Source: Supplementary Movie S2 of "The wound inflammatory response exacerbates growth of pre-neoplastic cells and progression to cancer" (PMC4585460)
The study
The authors use translucent zebrafish larvae, some expressing oncogenic RasG12V with eGFP in certain skin cells (pre-neoplastic cells), make laser wounds in the flank, and film how innate immune cells behave around wounds and around pre-neoplastic cells.

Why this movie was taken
It is the wounded control without pre-neoplastic cells, for comparison with an unwounded and a wounded Ras-positive larva. It shows a living, anaesthetised 5-days-post-fertilisation Ras-negative sibling, mounted on its side at 28°C. Red is LysC:dsRed, which labels neutrophils; no green RasG12V cells are expected. The flank was laser-wounded just above the cloaca 90 min before imaging. Single panel, confocal, 63x glycerol lens. The paper's movies were recorded at 1 or 2 frames per min; which rate applies here, and so the total duration, is not stated. No clock, scale bar or wound outline is visible in the frames supplied, so the exact wound position is not marked.

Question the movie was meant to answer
Where are the neutrophils in a wounded flank without pre-neoplastic cells, and how do they move over time?

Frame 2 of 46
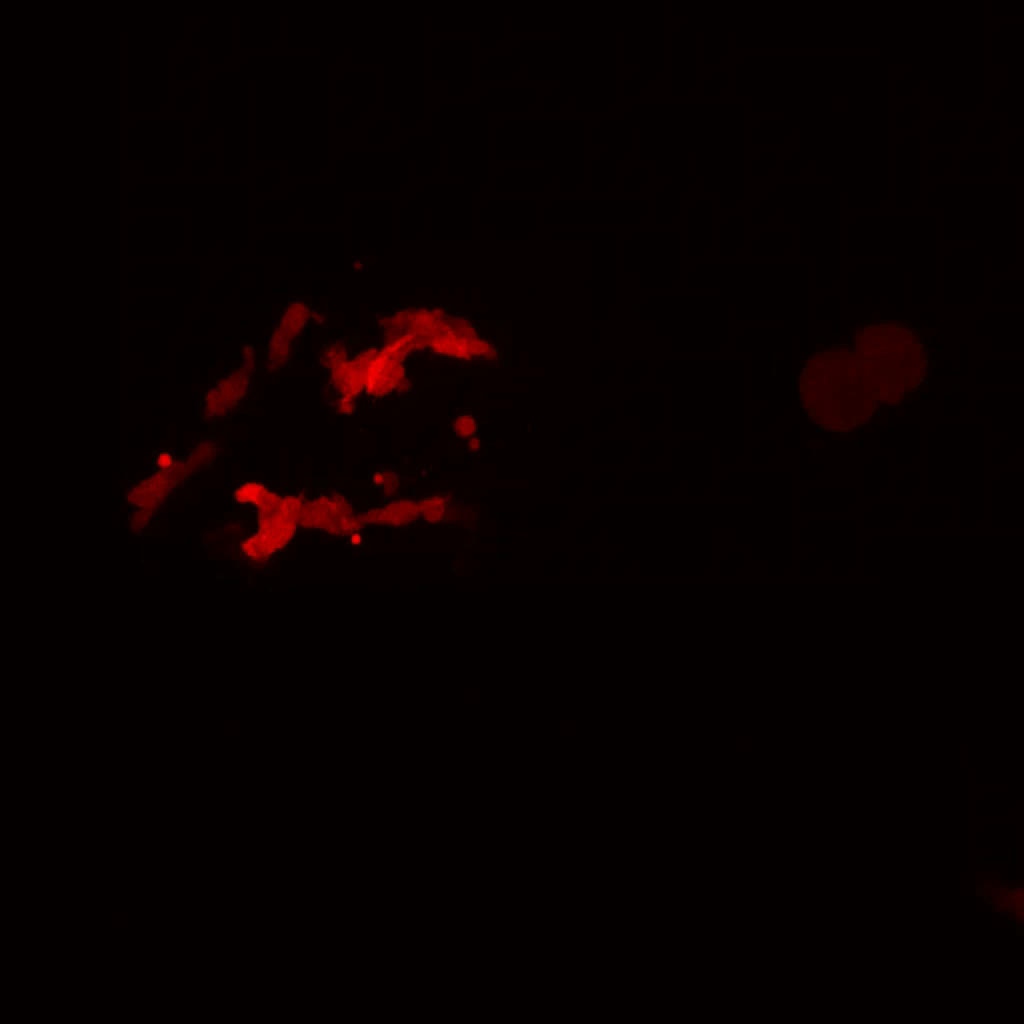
Neutrophils have already gathered in one patch of the flank, as expected 90 minutes after a laser wound. They are fast, amoeboid innate immune cells, and LysC:dsRed fills them, so the signal reports their position and shape while skin and muscle stay unseen. Work in other zebrafish wounds shows that damaged epithelium releases hydrogen peroxide, lipid signals and chemokines, drawing neutrophils out of nearby haematopoietic tissue and vessels. They crawl in by pushing out actin-rich fronts and contracting the rear, clear debris and microbes, then die or migrate away. With no RasG12V cells here, the movie tests how neutrophils respond to the wound alone.

Elongated, lobed cells, some touching in clumps, surround a largely unlabelled centre, while most of the remaining flank is empty. That is probably the wound and its margin, although the wound is not marked. The stretched and forked shapes suggest crawling cells, but one frame cannot show direction or speed. Small round bodies among them may be fragments of dying neutrophils or material shed by them. Two large, smooth, dim spheres lie well away from the cluster; they lack a crawling shape, so they may be swollen cells or non-neutrophil fluorescence.

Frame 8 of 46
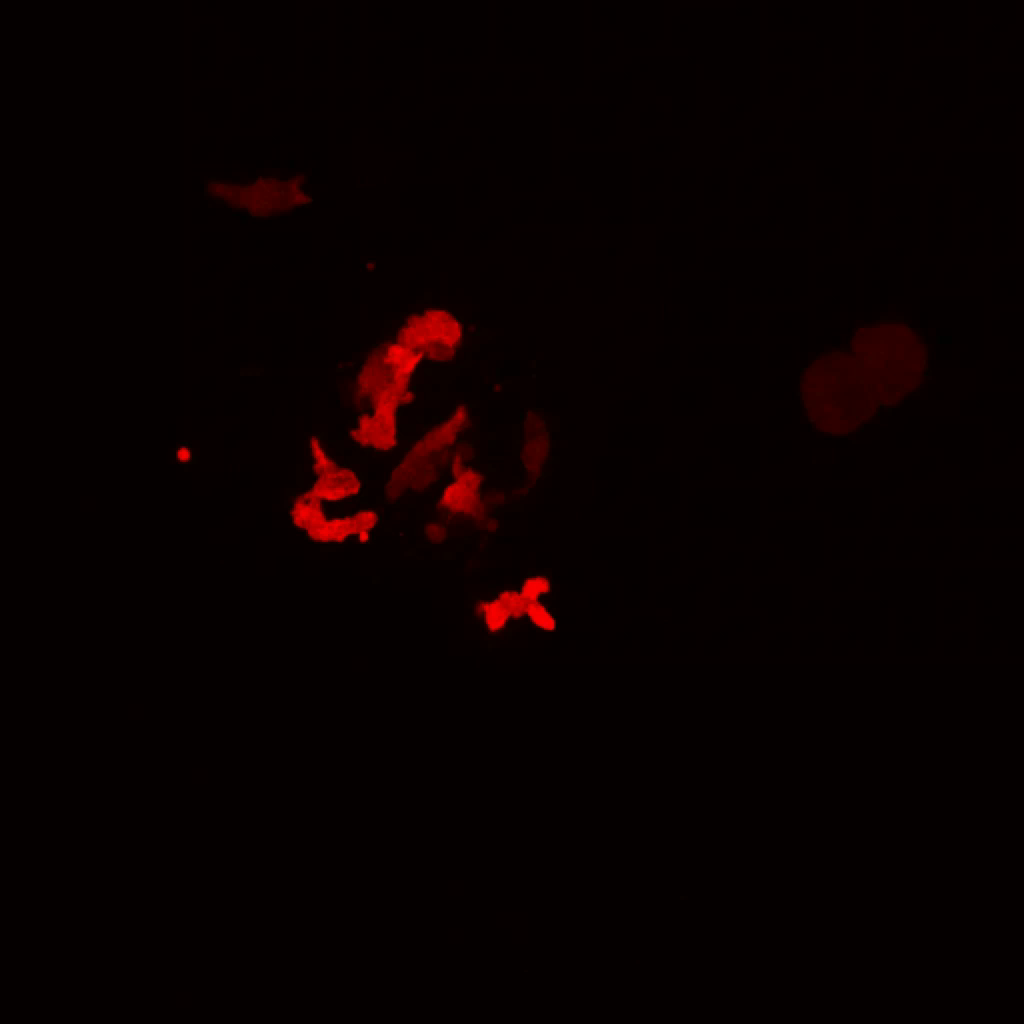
The neutrophils are actively patrolling and regrouping at a local focus, rather than sitting at a fixed margin. Nearly every cell remakes its shape from one frame to the next, rounding, forking or stretching as actin-driven fronts probably form and collapse. They move so far between frames that most individuals cannot be followed with certainty. The outlying cells on one flank of the patch disappear from there as the group becomes more compact, so some probably moved inward, while at least one may have left. Cells also enter the space that looked like an empty wound centre, so my earlier reading of that gap as the wound was too firm.

Traffic continues: a branched neutrophil becomes bright just outside the group, probably rising from deeper tissue, and another appears farther away, its direction still unclear. Local retention fits lingering wound attractants or neutrophil-to-neutrophil signals such as LTB4, known from other wounds but not visible here. The isolated small round bodies and two large spheres barely move, so tissue drift cannot explain the crawling.

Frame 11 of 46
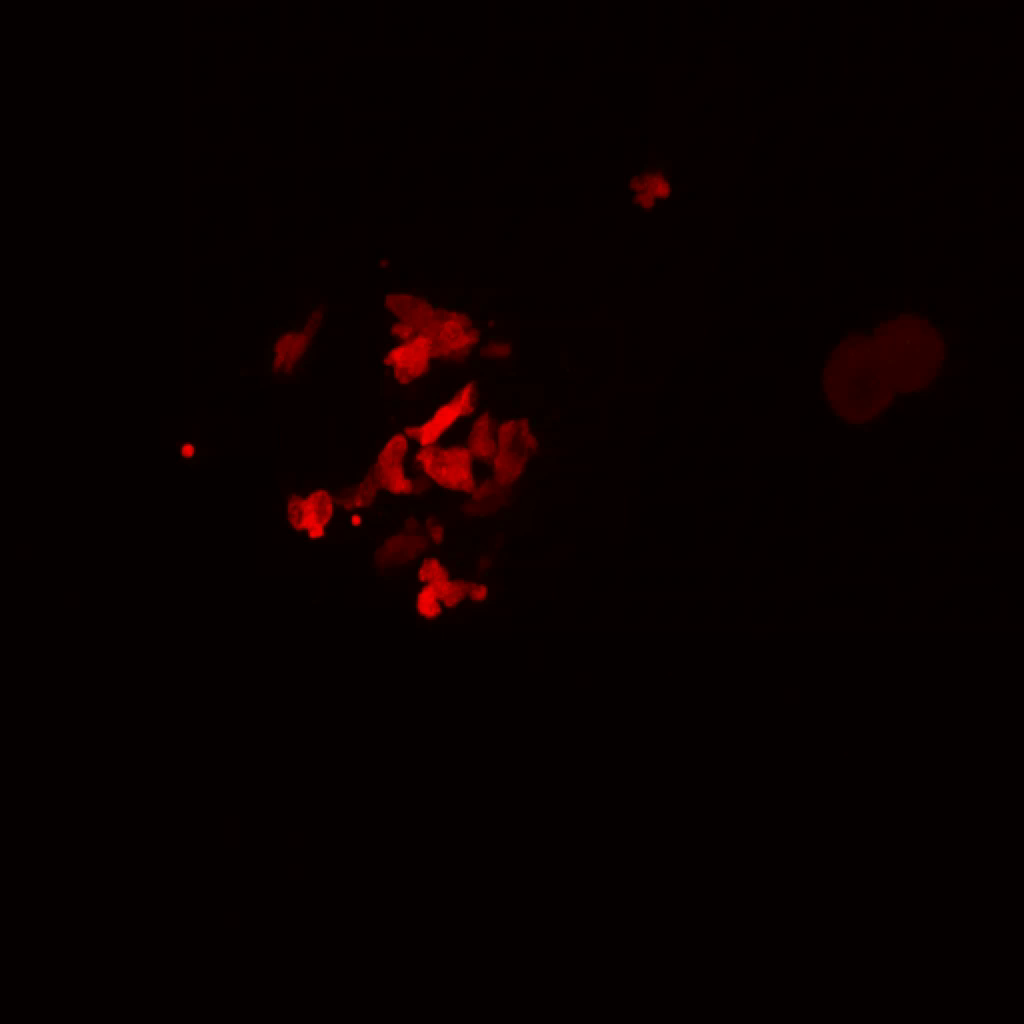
The wound-side group is still recruiting neutrophils, although only one of two arrivals is clear. The branched neutrophil just outside the group crawls to its lower edge, then slows there while continually reshaping its lobes. The dim outlying cell crawls in to the outer edge of the upper clump within two steps. It then either merges there or slides past, because an equally dim, stretched cell now lies apart on the outer side, toward the isolated small body. Inward crawling still suggests an attractive cue from this patch, from damaged tissue or from the neutrophils already there, but reaching the patch need not mean staying.

Inside, the neutrophils keep exchanging places and now pack several cells into the middle, so they probably search the damaged area rather than settle. One cell sits against a small round body, then the neutrophils leave it exposed in nearly the same place. That suggests cell debris touched but not engulfed, though its origin is unknown. Another lobed neutrophil has just appeared well outside the group, too late to tell its direction.

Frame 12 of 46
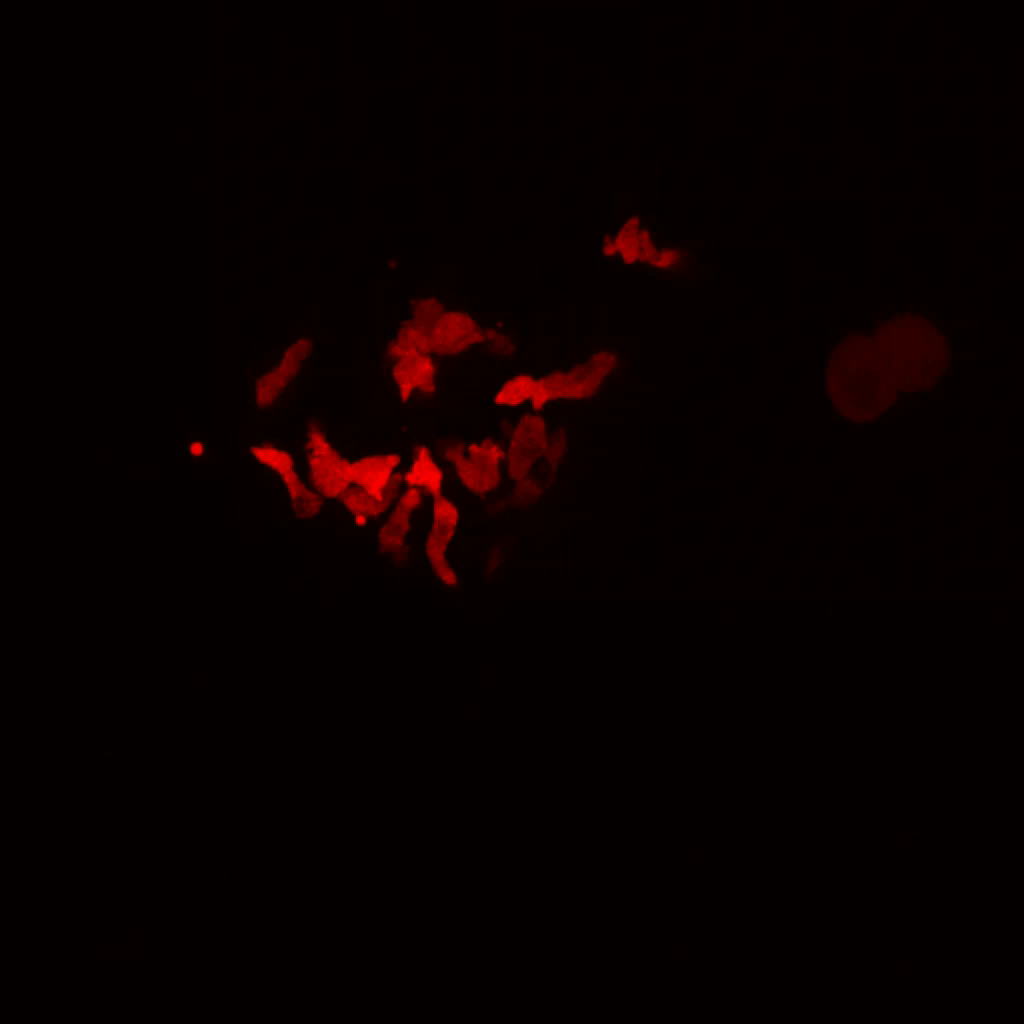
The newest outlying neutrophil now declares its direction: it crawls toward the wound-side group, changing from a compact lobed cell to a stretched one with protrusions at both ends. Recruitment therefore continues, although one step cannot show that it will arrive. The branched neutrophil at the lower edge has probably moved inward too, since its former place is empty and a long, sinuous cell now reaches into the group from just above it.

Other neutrophils spread out within the patch. A rounded cell at one side elongates with a bright tip pointing outward, and an elongated cell, or two end to end, now lies at the opposite side. The middle opens again, so neutrophils probably pass through it rather than holding it. The upper clump reshapes but stays nearly in place, suggesting local contact or retention while its neighbours roam. A neutrophil again touches the small round body, which remains visible, with no clear engulfment.

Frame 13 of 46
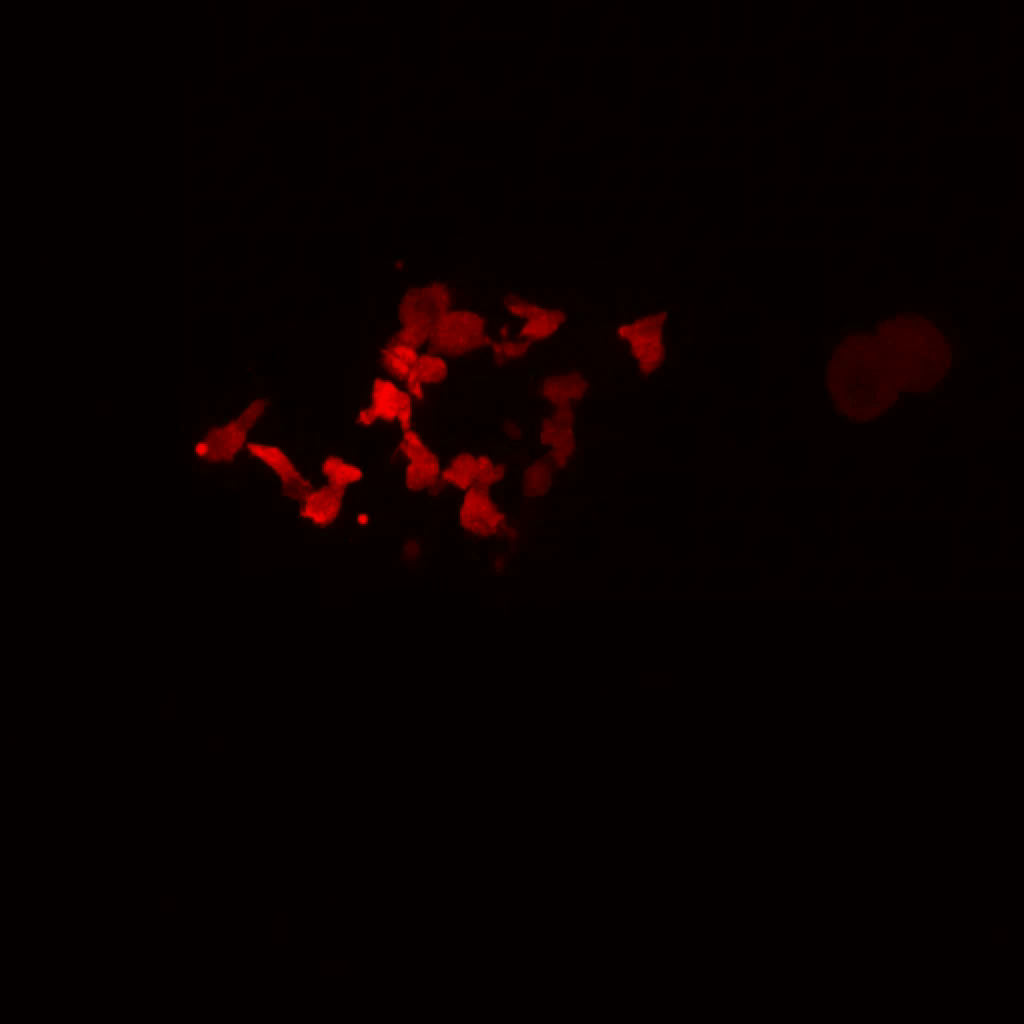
The neutrophils keep redistributing within the patch, and several now form a broken ring around an unlabelled middle. The upper clump extends down into a chain of lobed cells that nearly meets the lower group, while the long, sinuous cells at the lower edge have pulled in, moved or left the imaged depth. This could be crowding along a damaged margin, but neutrophils filled that middle only two frames ago, so the ring may be a passing arrangement.

One neutrophil on the group's outer side crawls outward along its long axis and reaches the isolated small round body, so cells still explore away from the cluster. Contact may be the start of uptake or a chance encounter. The other small body is exposed again, evidently not engulfed.

The outlying neutrophil probably came closer and compacted into a wedge. However, the stretched cell nearby has also gone from its place, so the two could have been confused, and continued recruitment remains likely rather than certain.

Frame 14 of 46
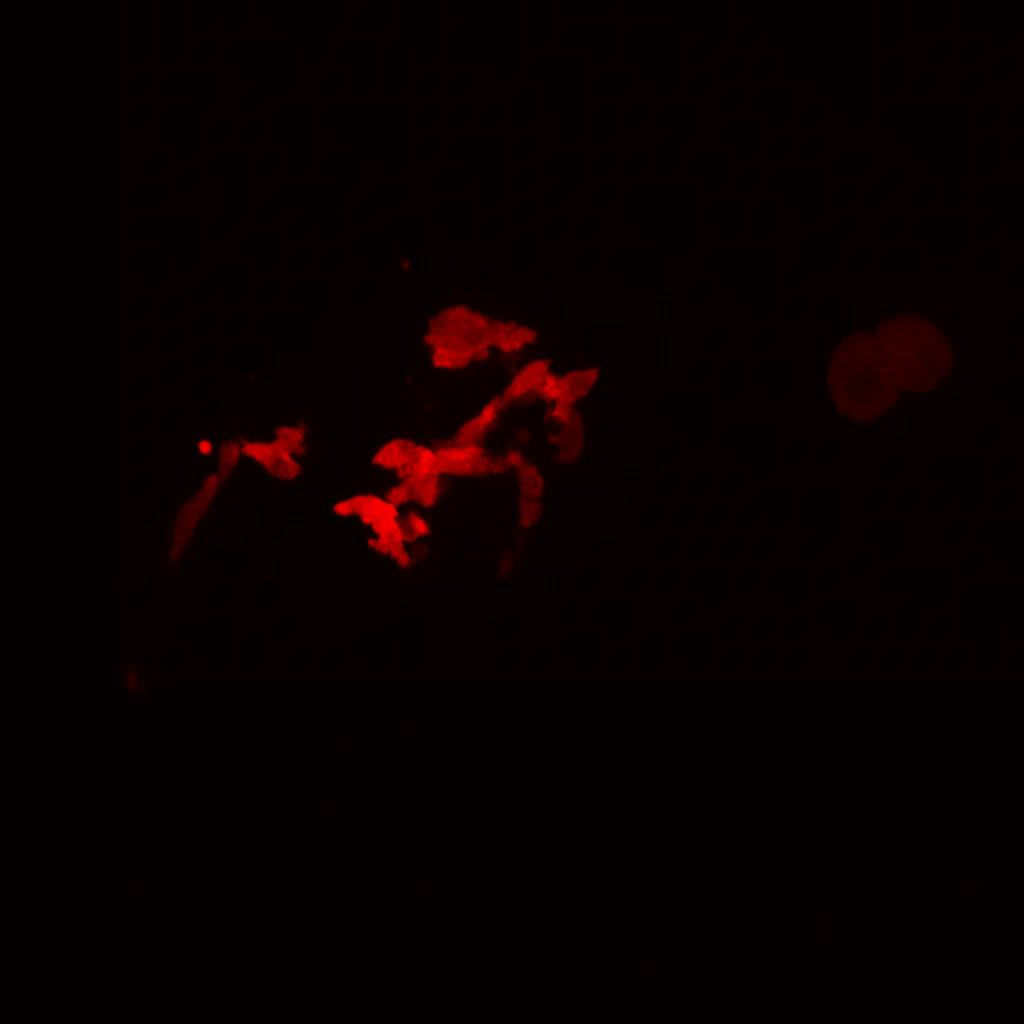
The neutrophils have broken their ring and streamed through its middle, which now holds long cells, or several joined end to end, bridging its two sides. This supports the earlier suspicion that the ring was a passing arrangement, not a fixed wound margin. Stretched shapes replace many rounded ones, as expected when cells polarise and crawl, although overlapping cells hide who moved where. The upper clump has lost its chain to the lower group and become more compact, so contact there does not hold its members for long.

The outlying wedge-shaped neutrophil has left its place, and a pointed cell now sits on the near edge of the group, so it has probably joined. On the opposite side, the isolated small body is exposed again, so last frame's contact did not end in engulfment; a thin, stretched neutrophil now extends away from it. The other small body is hidden where a bright neutrophil lies, which could mean overlap or uptake. A faint cell or fragment has appeared farther out, its direction unknown.

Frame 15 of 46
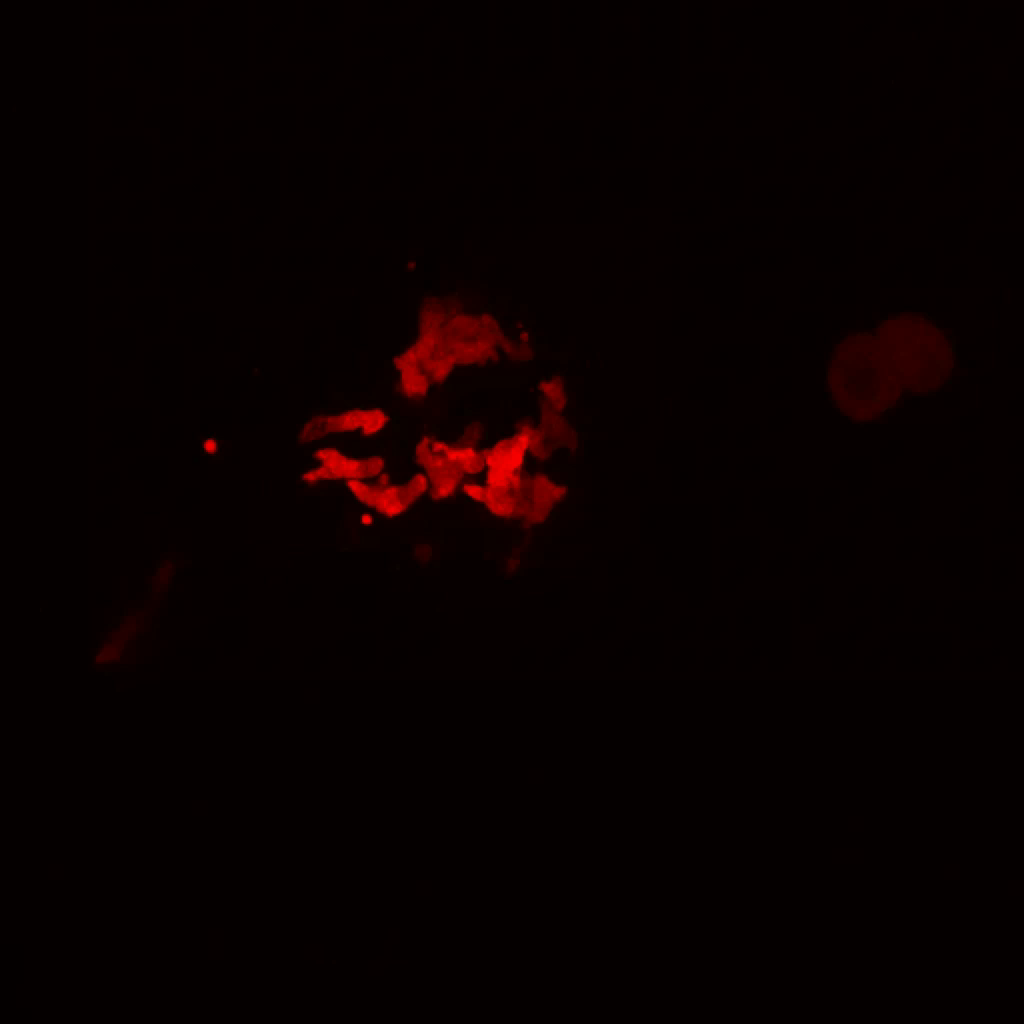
A neutrophil is probably leaving the wound-side group while the rest regroup, so traffic now seems to run both ways. The thin, stretched cell that pointed away from the isolated small body is gone from there, and a similar dim, slender cell lies about one body length farther out along the same line. In other zebrafish wounds neutrophils often crawl away again, but one step cannot separate departure from wandering. The faint outlying cell has also vanished from its place, so this could instead be that cell, stretched out and heading inward.

Inside, the chain bridging the middle has broken up. Several neutrophils now crowd at the lower far side, and three elongated cells lie nearly parallel on the near side, perhaps crawling along a shared tissue path. The upper clump spreads a lobe toward them, with tiny fragments at its opposite end. The hidden small body is exposed again, so overlap is likelier than uptake.

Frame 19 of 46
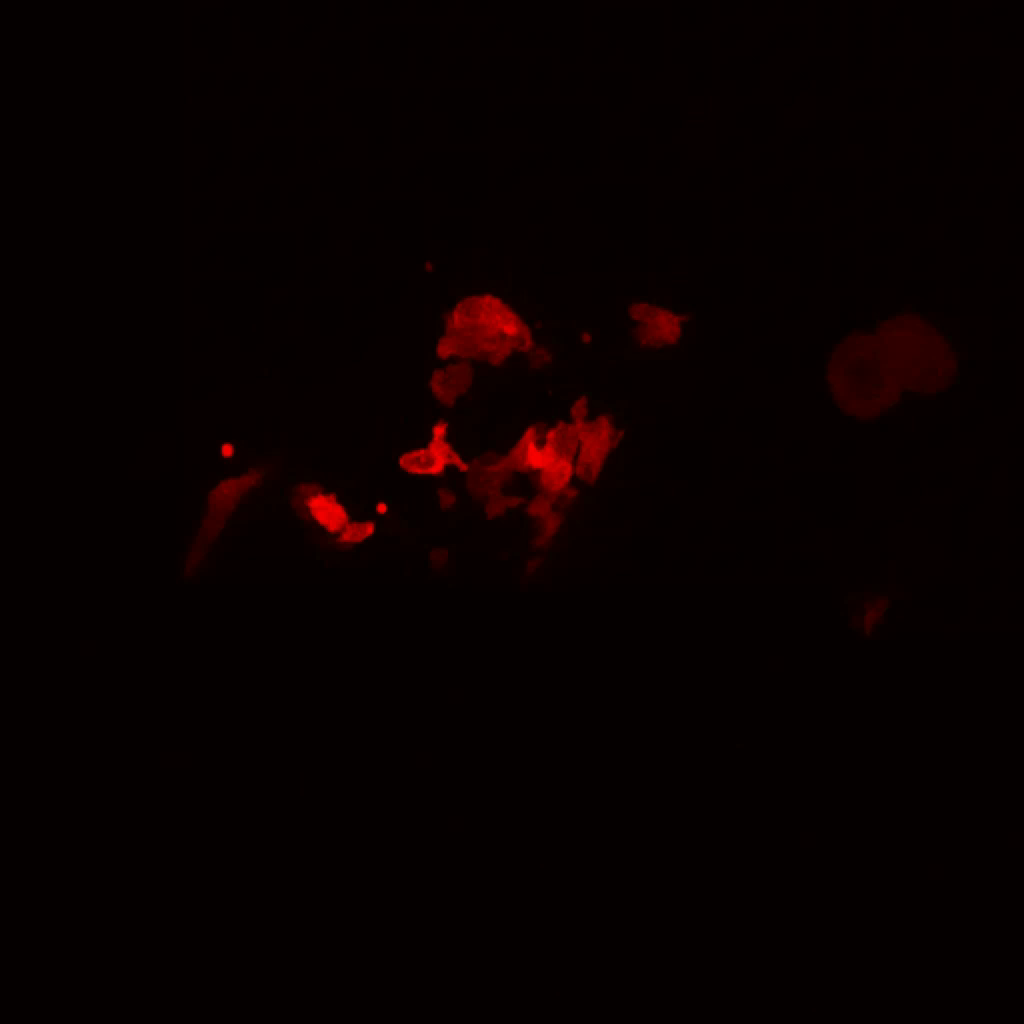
The wound-side neutrophils are dispersing, with cells now moving out as well as in. The upper clump spreads into an arch, then stretches a thin bridge toward a lobed cell at its outer end. A similar cell now lies free about a cell length farther out, so it probably pulled away, while the rest round up into a compact dome. The bright near-side cells gather briefly, then separate: a forked one stays while two sit farther out beside the small round body, still not engulfed.

My suspected departure weakens: that dim, slender neutrophil lingered outside, rounded up, then vanished from its place. A stretched cell now nearer the group may be it returning, or another cell leaving.

Across the flank, a faint neutrophil brightens almost in place, probably rising into the imaged depth. The small bodies shift together past the stationary spheres, correcting my no-drift reading: tissue shifts slightly, but neutrophils still crawl independently and farther.

